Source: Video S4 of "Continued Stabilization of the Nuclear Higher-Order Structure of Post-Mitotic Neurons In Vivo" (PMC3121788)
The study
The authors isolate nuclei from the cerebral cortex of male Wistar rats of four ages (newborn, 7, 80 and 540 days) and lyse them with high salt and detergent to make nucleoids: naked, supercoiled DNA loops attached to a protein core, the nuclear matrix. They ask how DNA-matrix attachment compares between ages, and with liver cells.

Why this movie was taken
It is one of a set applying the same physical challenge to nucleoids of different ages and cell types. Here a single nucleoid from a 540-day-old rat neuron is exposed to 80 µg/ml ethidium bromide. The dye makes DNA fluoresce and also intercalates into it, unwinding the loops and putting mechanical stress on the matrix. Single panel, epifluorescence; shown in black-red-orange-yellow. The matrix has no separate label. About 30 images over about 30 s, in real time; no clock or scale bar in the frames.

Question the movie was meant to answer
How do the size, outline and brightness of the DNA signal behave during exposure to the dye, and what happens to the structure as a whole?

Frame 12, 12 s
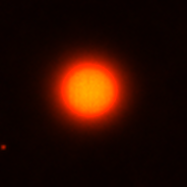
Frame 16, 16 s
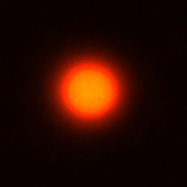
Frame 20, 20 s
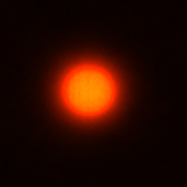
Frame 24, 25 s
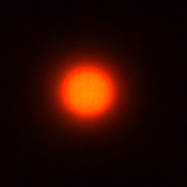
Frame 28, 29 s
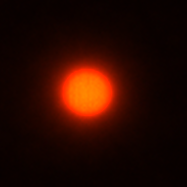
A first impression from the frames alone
A faint DNA halo grows late, while the core is still dimming and narrowing. Seen: until about 12 s core and skirt fade together. Later the glow far from the edge widens and brightens while the core dims and its edge stays crisp (my earlier notes put the far-glow gain at roughly twofold by 30 s, on an approximate display scale). Known: bleaching cannot brighten a region, and a nicked loop loses its supercoils and spreads. Inference: a few loops relax outward one by one, perhaps nicked by illuminated ethidium, around a core whose anchors hold. The response of an old-neuron nucleoid may therefore be a small delayed leak of loops and not pure inertness. Alternatives are out-of-focus light after axial movement, free DNA diffusing away, or rising background.

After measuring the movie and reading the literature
Faint DNA halo spreads late around neuron nucleoid
In one stripped nucleus from an old rat neuron, held in dye and bright light, a faint outer cloud that looks like DNA first faded and then, from about 12 seconds, grew brighter and wider around a dimming, still sharp-edged core; what sets the delay was not tested.

A nucleoid is a nucleus stripped to naked DNA loops on a protein core. Ethidium unwinds the loops, which may spread as a halo. Here one nucleoid from an old rat neuron is watched for 30 s.

What cannot be tested comes first: there is no dark control, z-stack, dye start time or second old-neuron nucleoid. The cause of the effect is therefore open.

What is seen is solid for this nucleoid. In a ring well outside the core, light fades to a minimum near frame 8, then climbs 1.9-fold by frame 29, turning at frame 13, range 12-14. The gain is in unclipped red, occurs in 8 of 8 octants, and the far field falls meanwhile. The tail flattens while the edge beside the core stays as steep. The core dims throughout and narrows by 8-12%, though its values depend on an assumed colour scale.

Elsewhere, 2 of 4 other core-preserving movies gain a halo: S8 strongly from the first frame, S1 early and briefly. S2 and S3 gain none. The delay appears in 0 of 4. Core narrowing also occurs in S3 without a halo, so narrowing is no sign of loop release.

The best reading is some loop DNA spreading from a core that mostly holds, about 75%. Light-driven nicking is a reasonable cause: imaging light is reported to break DNA in ethidium halos (PMC5526987). But a simple dose rule fails here: S3 dims by about 28% with no halo, S8 by about 15% with the largest. Late ordinary unwinding is nearly as likely. Untethered fragments remain possible. Broad scatter or a focus change is not excluded: it fits the profile roughly, and most of the rise comes after about frame 19, overlapping two sideways steps. The crisp edge and the smaller earlier rise speak against it. 'One by one' has no support.

The paper's captions already describe a small homogeneous halo round a stable matrix, so the halo is not new and this nucleoid was not called inert. No timing turned up in the passages read. Its population data show no significant P80 to P540 halo difference. Figure 1 seems to exchange the P540 panels: '30 s' carries the speck and brightness of the first frame, '0 s' the wide halo of the last. The movie order is the credible one, since its fading slows with time and its background falls as in S1-S3.

Overall: a real but modest delayed halo in one nucleoid, a new case of a known kind. Shuttered light at equal dye time, on several nucleoids, would settle it.

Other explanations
1. Slow or late ordinary dye-driven unwinding, without light damage (about 40%, given that DNA spreads). For: it is the paper's own account of halos; S3's dimming without a halo speaks against dose alone. Against: S1 and S8 start at once and S4 waits, but dye start times are unknown. 2. Untethered DNA fragments diffusing away (about 15%, given that DNA spreads). For: no outer rim, tail still widening at the end. Against: gain mostly confined within about 85 px; tethering is not visible. 3. Axial movement or broad scattered light (about 20% overall). For: sideways steps at f20-23; frame 11 with 20-30% of its light in a 30 px blur fits frame 29 to 12.7-13.8%, far better than scaling (41-43%) or a single Gaussian (38-42%). Against: edge slope does not soften (0.100 to 0.115), some gain precedes the steps, and the fit underpredicts the core. No z-stack, so not excluded. 4. Rising background or dye uptake: opposed by the falling far field (under 5%). 5. Reversed movie: under 5%; light loss is fast then slow and background falls, as in S1-S3.

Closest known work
Nearest: PMC5526987 (opened). Same: ethidium-stained halos watched for up to 60 s under excitation light, which the authors say breaks DNA; stability differs between cell types. Different: cultured human cells, UV-treated and expanded in the dark first, scored by when a halo fails a brightness threshold. Left as possibly new: one old rat neuron nucleoid whose outer halo brightens after a delay while the core edge stays crisp. PMC3121788 (source, opened): halo reported, timing not. PMC3037911 (opened): same group's hepatocytes, ethidium unwinding makes a halo; no kinetics in passages read. PMC1977490 (abstract opening only): nucleoids scatter more light at 10 than at 50 ug/ml ethidium; bulk measurement. Vogelstein 1980 and Buongiorno-Nardelli 1982 not opened.

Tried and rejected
Bleaching alone and uniform background rise. Scaling or one Gaussian blur of frame 11. An age trend (one nucleoid per age). A light-dose rule across movies: failed. My first draft said S3 bleaches at least as much as S4; that was wrong, S3 loses about 28% and S4 about 32% on the middle scale. It also used the inward shift of the steepest green slope (25 to 20 px) as evidence of a crisp, retreating edge; that slope lies in the clipped zone and can follow the colour scale, so it is replaced by the red-only slope. Early frames with missing values and the failed first blur fit were not used. Eight literature searches gave one directly relevant paper on light-damaged halos.

